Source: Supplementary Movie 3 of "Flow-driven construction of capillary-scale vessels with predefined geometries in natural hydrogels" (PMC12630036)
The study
The authors use a femtosecond laser to cut hollow channels in natural hydrogels inside a microfluidic device, seed human umbilical vein endothelial cells (HUVECs) on one side of the gel, and study how cells form vessels along the channels with or without flow.

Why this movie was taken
To map local movement along a straight channel, 20 µm in diameter, in collagen gel. The condition is most likely static (no flow), but the flow version (10 mmH2O) cannot be excluded. Single panel: grey phase-contrast, no fluorescent marker, with a coloured mosaic over the channel strip from particle imaging velocimetry (32-pixel windows, 16-pixel step). Hue gives direction of local movement, saturation its magnitude; no colour key is shown. Source images were taken every 15 min for 24 h, from day 2 to day 3 after seeding, with a 20× objective. No clock or scale bar is visible; the movie's exact time per frame is not stated.

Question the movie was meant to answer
In which directions, and how much, do cells move along the channel over time?

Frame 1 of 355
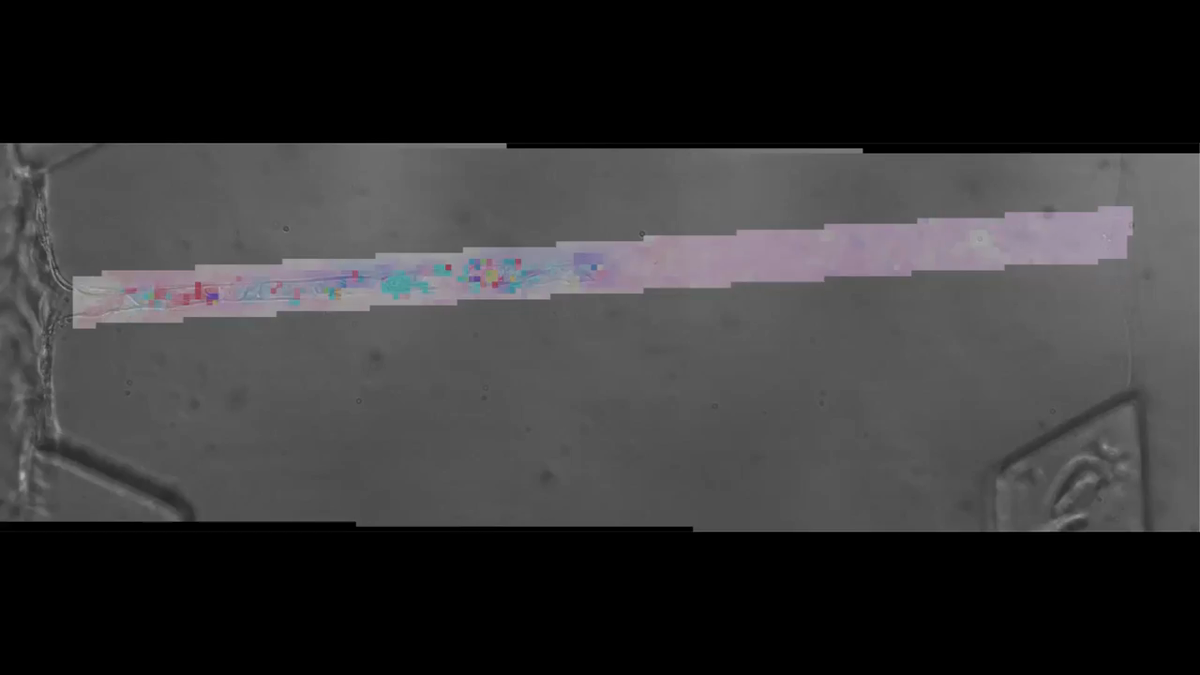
Endothelial cells (HUVECs) are colonising a hollow channel cut through collagen, and by day 2 they have filled roughly the half nearest the seeded side. The parent layer lines the gel edge between the device posts and feeds into the channel mouth. From there, thin, elongated cell outlines run along the channel axis to a front near its middle, with no recognisable cells beyond it.

In other work, endothelial cells in such confined tracks align with the walls, pull on collagen through integrins and actomyosin, and stay joined by VE-cadherin, so leaders and followers can advance as a strand. A 20 µm bore is about the width of a cell or two, so the channel probably guides them with little need to degrade matrix. Whether this strand has a lumen cannot be told from phase contrast.

The velocimetry asks whether the strand moves as one stream or as individuals. At this moment strong, differently directed motion is patchy and confined to the cell-occupied half, suggesting that neighbours shift, extend and retract independently. The empty half shows faint, nearly uniform displacement, probably stage drift or slight gel movement, so it should not be read as migration. One frame cannot yet show net advance.

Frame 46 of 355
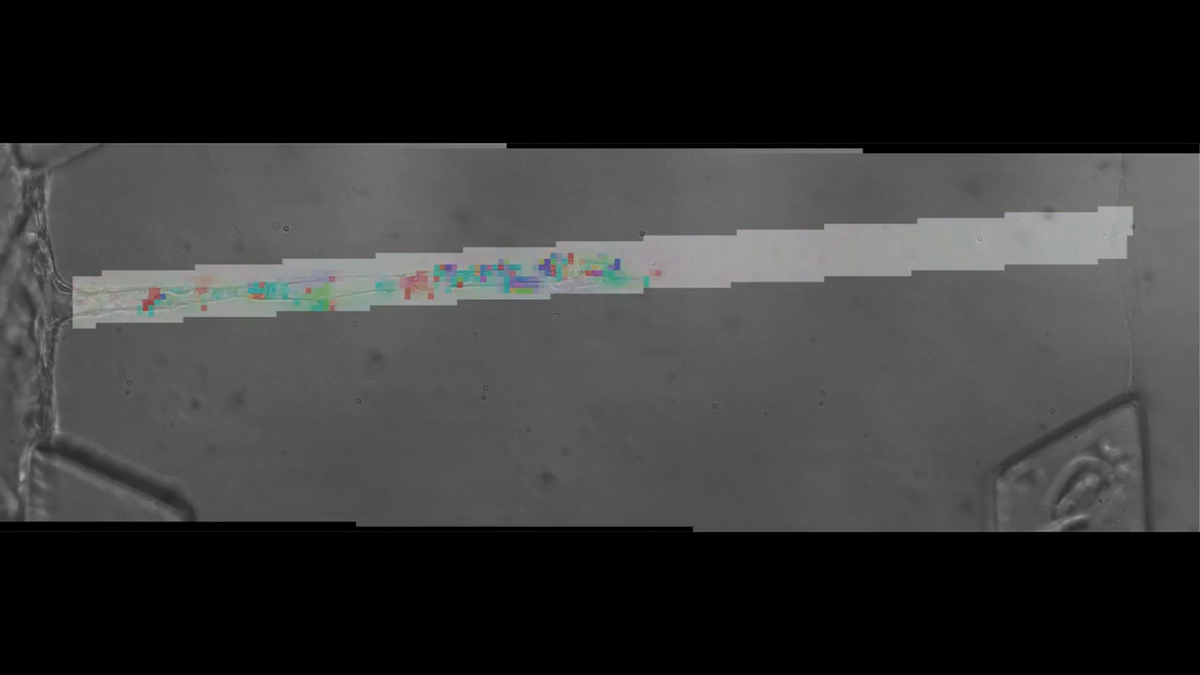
A follower is catching up with the leaders, so the cells at the tip are bunching while the front hardly advances. Over these 3 h the rear of a large granular cell moves from about 36% to 43% of the channel. The two smooth, spindle-shaped cells that start ahead of it stay near 42-50%, and the granular cell slides alongside and partly over them. Only thin protrusions reach slightly farther, to about 53%.

In other sprouts endothelial cells overtake one another even at the tip (PMC6594931), so this may be the start of a change of leader rather than simple closing up. The gap it leaves behind is spanned only by thin outlines along the walls, which makes continuity with the parent layer weaker than cell bodies packed end to end.

One direction recurs in cell-sized patches over the advancing bodies, and it matches their visible displacement, so it marks forward migration. A patch behind the front registers the opposite direction, perhaps a rear retracting. The finely mixed vectors may partly be failed matching across 15-minute gaps.

The faint, uniform displacement in the empty half has faded after changing along that whole length together; marks far from any cell shift by a similar small amount, so it is drift rather than cell-generated gel traction. The channel ahead still shows no recognisable cells.

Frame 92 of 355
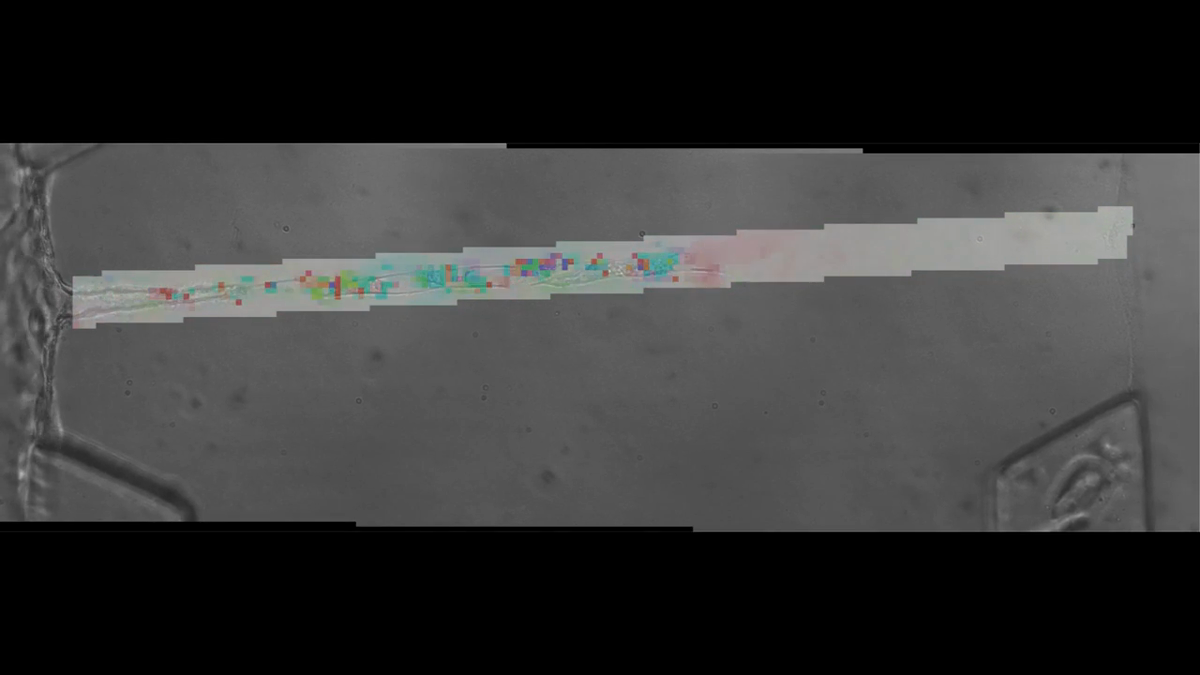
The strand has a new leader: the granular cell has overtaken the smooth cell that was at the tip and now extends the strand. Its body front advances from about 49% to 56% of the channel in 3 h, and late in the interval a thin protrusion lengthens ahead of it to about 63%. The smooth, elongated cell stays at about 43-50% and ends up behind, so migration at the tip is adding length through neighbours sliding past one another. In other sprouts tip cells are replaced in this way several times within 36 h (PMC6594931).

The bare region immediately ahead shows weak displacement that fades with distance, opposite in direction to the advancing bodies. A particle in the gel just ahead of the protrusion starts moving back toward the leader when the protrusion arrives, by about 0.35% of the channel length, while distant marks hold still. The gel itself is therefore being drawn in, and drift cannot explain it; the leader is probably pulling collagen through integrins and actomyosin. Front motion still alternates in direction, suggesting advance in extend-and-pull cycles.

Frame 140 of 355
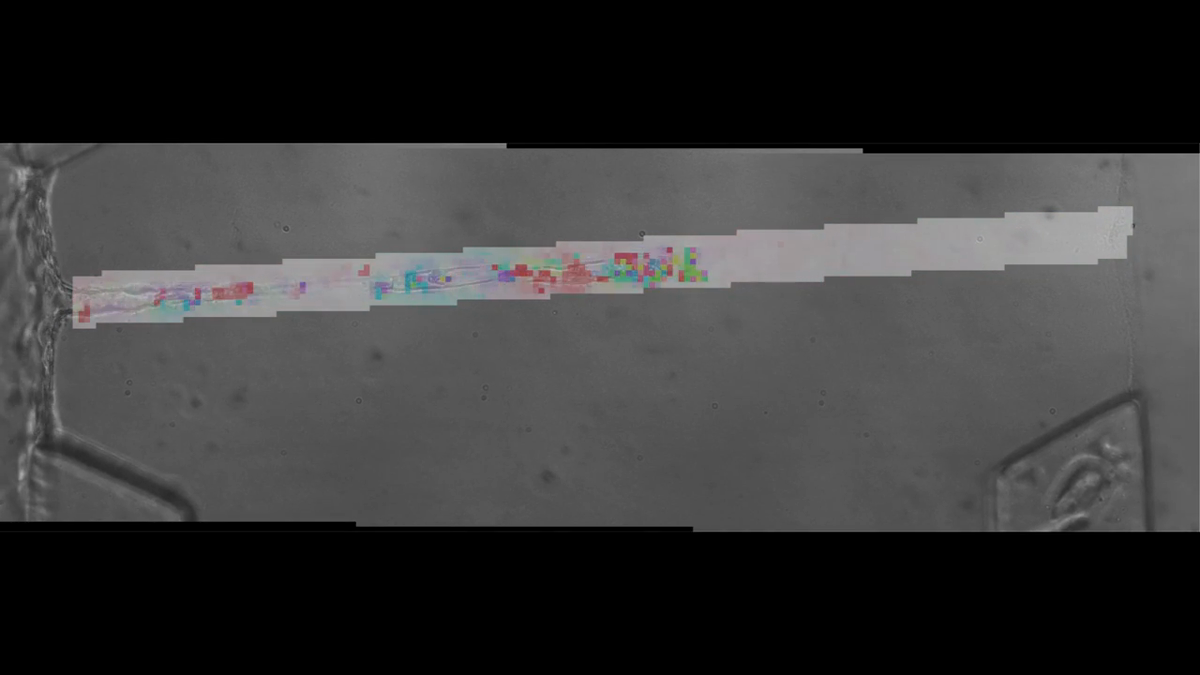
The leading cell rounds up and probably divides, and this is what stalls the strand. About an hour into the interval the long granular leader draws in within 15-30 minutes to a smooth sphere, leaving fine strands and particles where its protrusion lay. It holds that shape for about 1.5 h near 53% of the channel. In the same channel filmed without the mosaic, a furrow then splits the sphere, two granular lobes appear, and they begin to spread again; chromosomes are not labelled, so division is very likely rather than proven.

The gel reports the change in force. At first the bare region ahead is still drawn back toward the leader. As the cell rounds, the gel ahead springs forward while the strand just behind moves rearward. A gel particle at 64% returns in about 30 minutes the whole 0.4% of the channel length by which it was still drawn in, with distant marks still. This is elastic recoil after the leader lost its grip; in other cells, adhesion falls at entry into mitosis and rounding follows (PMC10104879). A smaller outward displacement recurs around the time of cleavage.

The motion front ends about where it started. Rearward patches cover several followers, so they are not simply pushing the leader; in the trailing strand, cells have drawn apart and only thin processes span one stretch.

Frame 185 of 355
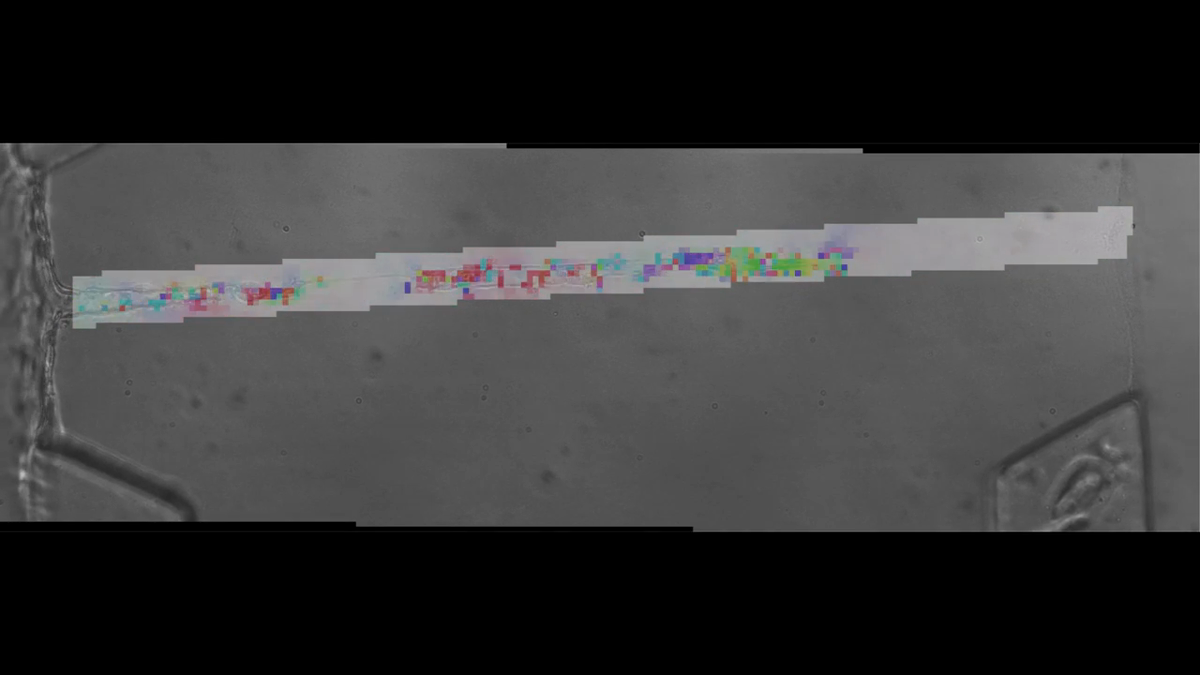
The leading cell re-spreads after its rounding and resumes migration, protrusions first. Two processes extend along the channel walls and reach about 60% of the channel while the granular body is still near 55%. The body then follows, its front moving from about 55% to 65% in under 3 h, with a process tip near 73%; this is the fastest sustained advance so far. The motion front therefore marks real migration. Two daughters cannot be told apart in the spread body.

The next granular cell stays almost in place at about 43-48%, so the distance between the two grows, bridged by thin, smooth cell outlines. The strand is lengthening by stretching and rearrangement more than by advancing as a block; whether junctions hold across the bridge cannot be seen.

Farther back, near 17% of the channel, another cell swells into a compact lemon shape late in the interval. As it does, displacement spreads away from it on both sides and beyond cell outlines, which would fit neighbours and gel relaxing as it loosens its grip. Rounding for division is possible, but no cleavage is visible.

The jumbled vectors at the tip do not give a reliable heading; fast movement may defeat matching.

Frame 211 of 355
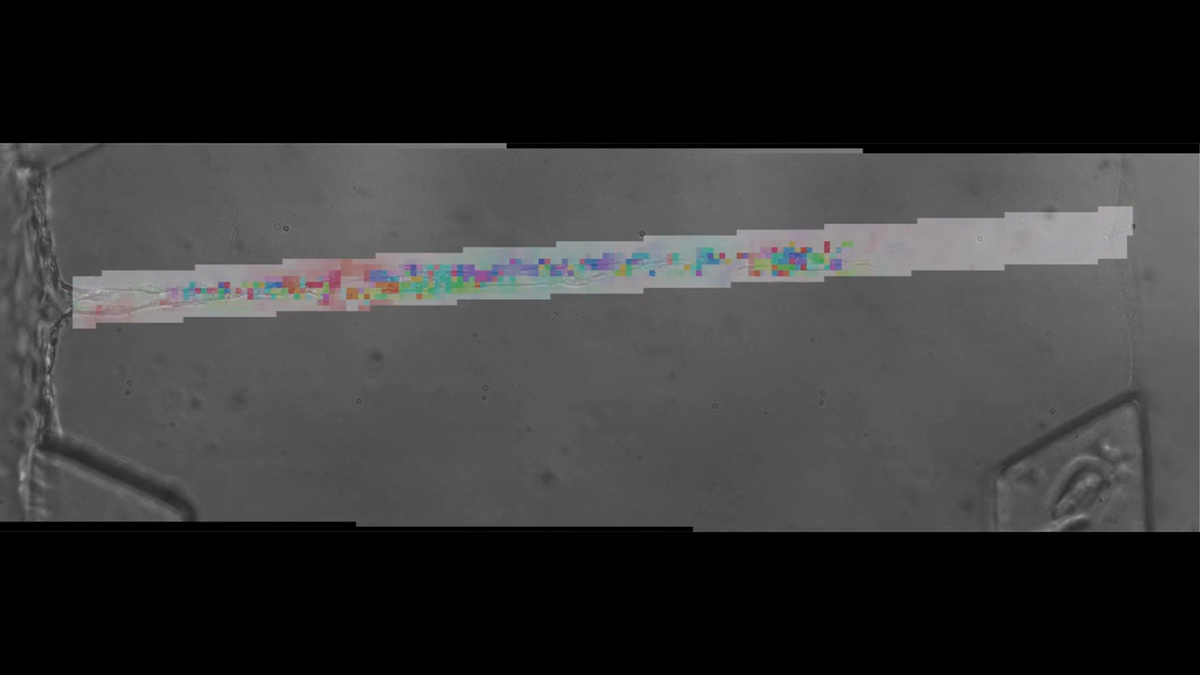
The leading cell keeps advancing at an undiminished pace, while well behind it two groups of cells narrow a gap in the strand. The leader's body front moves from about 65% to 71% of the channel in 1.75 h, as fast as during its recovery, and its branched process reaches about 78%. The mapped motion stays near three-quarters only because the thin process is too faint for it. The body shortens and becomes strongly refractile, which suggests a thicker, more contracted cell, though focus could contribute. A slender cell and fine links trail behind it.

In the trailing strand only a thin, straight process spans the gap, so continuity there is tenuous. The trailing cell moves in steps toward the tip, from about 21% to 24%, while the rear of the group ahead moves back from about 31% to 29%. The two probably pull on each other through the process and shared collagen, although the trailing cell may simply crawl along it. The lemon-shaped cell farther back flattens again.

At the latest moment the pattern flips: the trailing side moves toward the parent layer, and cells ahead of it toward the tip. The displacement spreads beyond cell outlines, as expected if tension eased and the gel relaxed; the process is still visible, so a break is not the cause seen here.

Faint rearward displacement has returned ahead of the tip, perhaps the leader pulling on collagen again.

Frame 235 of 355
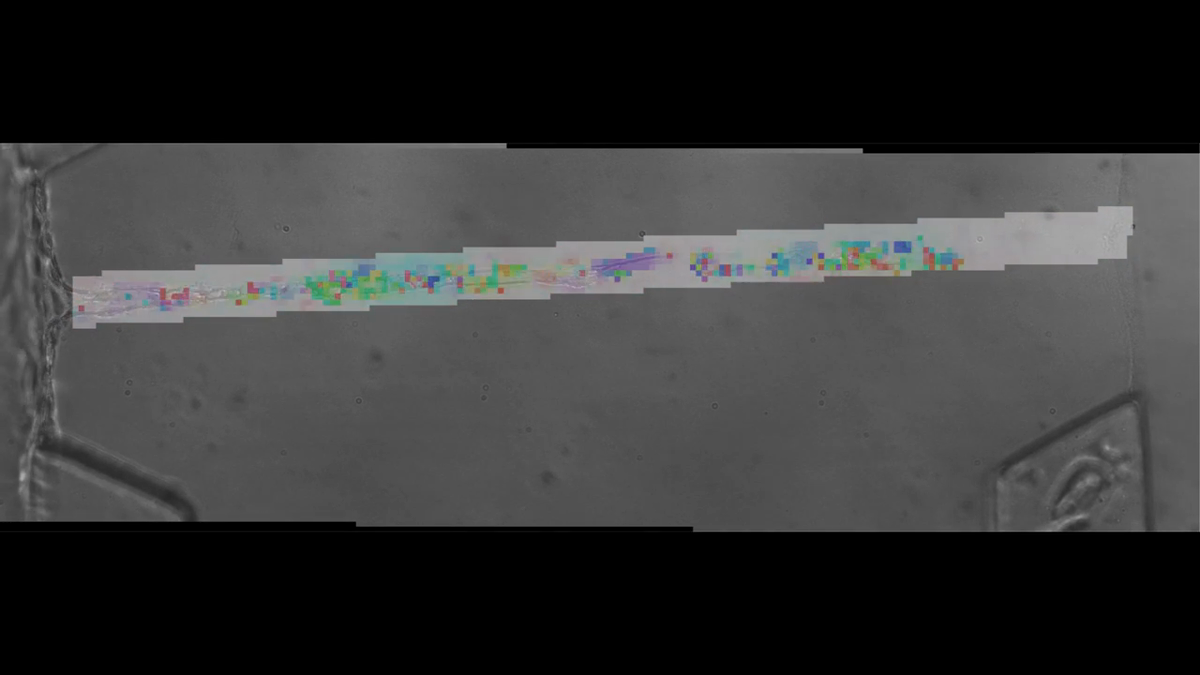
The leading cell advances with reach and body together, while the gap in the trailing strand closes. A branched, wavy process lies ahead of the leader and its tip moves from about 78% to 83% of the channel in 1.5 h. The body front follows from about 71% to 75%, a similar gain. The motion front jumps farther, from under three-quarters to 84%, because it first misses and then picks up the process; an isolated patch near four-fifths is its tip. Probably the process anchors to collagen through integrins and actomyosin draws the body after it.

Behind it, movement splits into clusters. A mid-strand cell stretches a long, straight process tipward to about 54%, over which one coherent patch lies. The slender cell just ahead moves away from the process tip, so that a bare stretch of about 3% of the channel separates them at the end. The strand is not advancing as one stream.

Farther back, the trailing cell and the group ahead meet across their former gap, with a kinked, narrow link between them. Displacement there runs rearward, then fades, and gives way to a broad, forward-type patch among the trailing cells. That sequence suggests repeated pulling and release between neighbours rather than a single recoil.

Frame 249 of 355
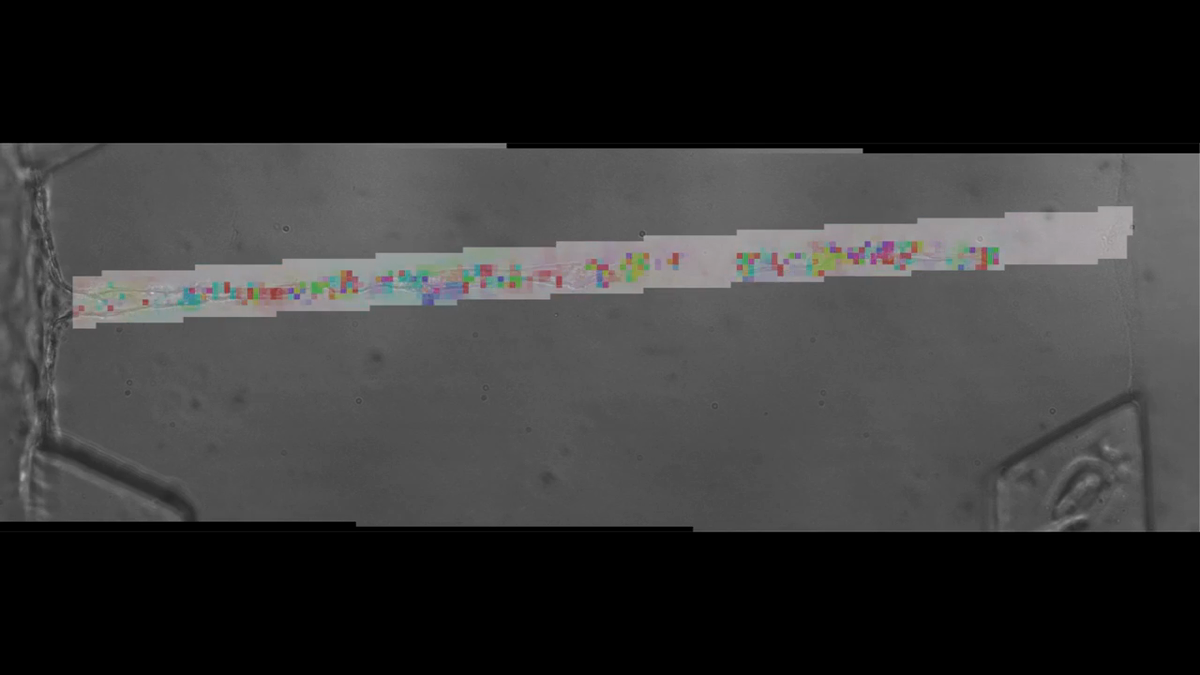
The leading cells pull away from the strand and probably detach from it. The leader's body front moves from about 75% to 79% of the channel in an hour and its process reaches about 87%. The rear edge of the leading group moves faster, from about 58% to 63%, rounding into a blunt, hooked tail. Actomyosin contraction is probably drawing the rear along after it let go.

On the other side of the gap, the long process from the mid-strand cell holds at about 55%, then shortens and loses its crisp outline. Between its tip and the hooked tail no process is visible, although a very thin or out-of-focus thread cannot be excluded. Retraction on both sides fits a broken contact better than a quiet bridge. The leaders keep moving, so they do not need a continuous strand behind them to migrate.

Among the trailing cells, forward-type displacement passes tipward while rearward-type displacement spreads behind it, then both fade. The links there thin to threads in places, which fits repeated pulling and release between neighbours. A faint rearward-type patch ahead of the tip comes and goes; the gel edge at the far opening has barely begun to creep inward, so leader traction is possible but weak.

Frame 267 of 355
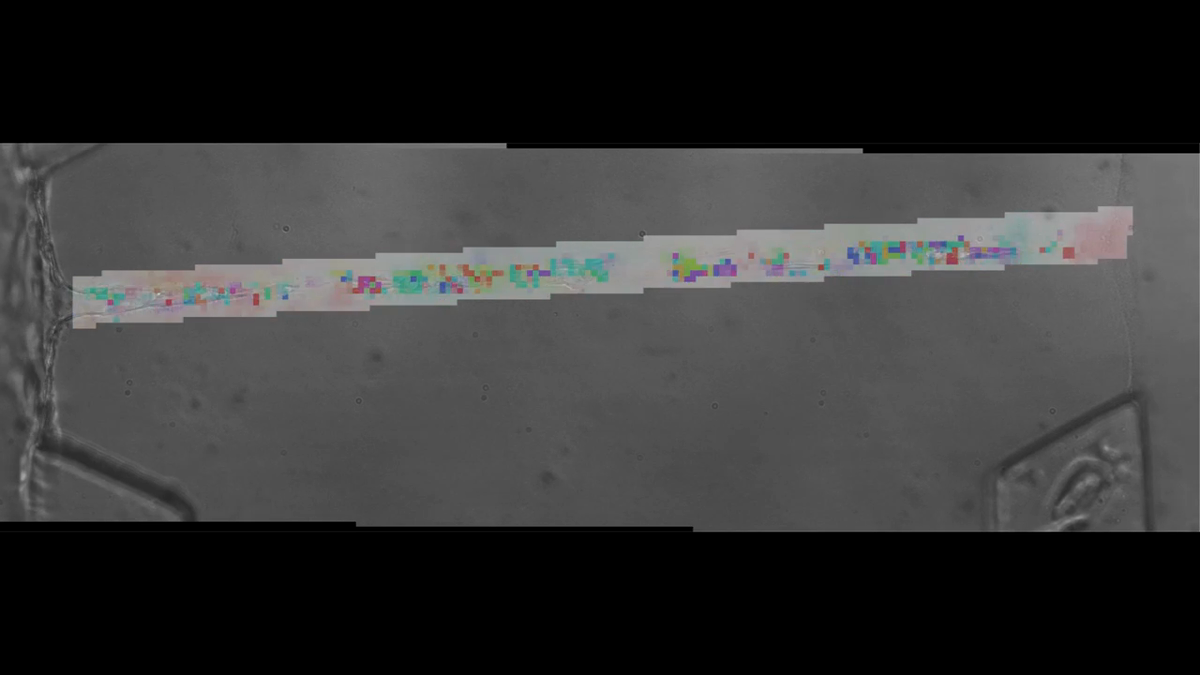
The leading cell makes its fastest body advance of the movie so far and begins to draw in the gel at the far opening. Its body front moves from about 79% to 85% of the channel in 1.25 h, while its process extends to about 92%. The mapped front alone, at 89-90% with small separate patches farther ahead, understates this. Beyond the tip, rearward-type displacement appears and strengthens to the far gel edge. Texture at that edge creeps toward the leader while marks in the gel away from it hold still, so this is real deformation, best explained by the leader's traction on collagen near a free edge.

Behind the leaders, a cell-sized unit leaves the strand and crosses most of the gap. Its front moves from about 58% to 63%, and a new bare stretch opens behind it at 51-56%. The gap is being refilled by an individual follower, in relay. A cell in the leading group also moves on and leaves a small round body near 71%, probably shed debris or a dead fragment.

Among the trailing cells, rearward-type displacement recurs closer to the parent layer, so pulling and release continue there.

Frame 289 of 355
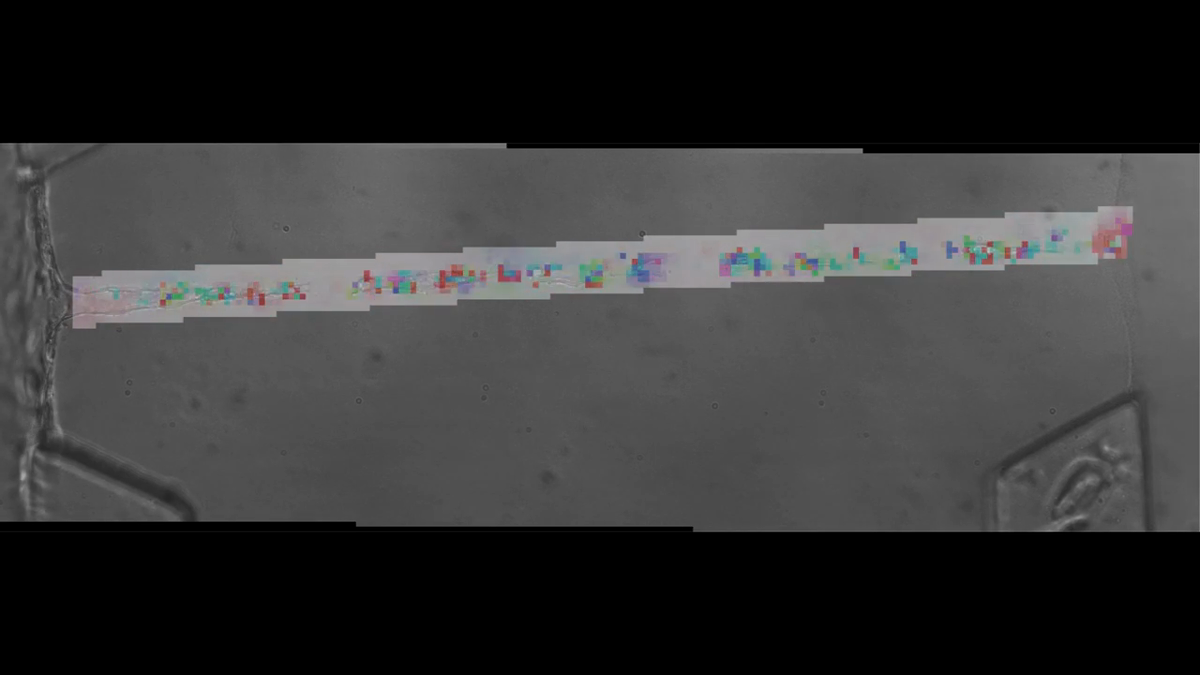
The trailing strand loses its visible link to the parent-side cells, while the leader goes on pulling at the far gel edge. At about 22-26% of the channel the last thread bridging the two thins and then disappears late in the interval, and the ends draw apart. Cells ahead are now cut off from fresh supply, as far as phase contrast shows. At about the same time a small, bright, rounded cell appears near 43%, with round granules ahead of it. Cell death is a likely reading, but division or detachment could look alike.

The leader's body advances steadily but more slowly, its front moving from about 85% to 88% in 1.5 h. Its process branches and holds near 94-95%; the mapped front falls back and returns only because the branches are faint. No cell has visibly come through. Texture at the gel edge is drawn farther inward, eases slightly, then shows a strong, compact rearward patch over the last 3-4%. Renewed leader traction on a yielding edge explains this, although matching is poor inside the patch.

At mid-strand, another follower extends fine axial processes from about 51% to 56% while the cell body behind barely moves. The rear of the unit ahead shifts from 56% to 61-62%, moving that gap tipward and continuing the relay.

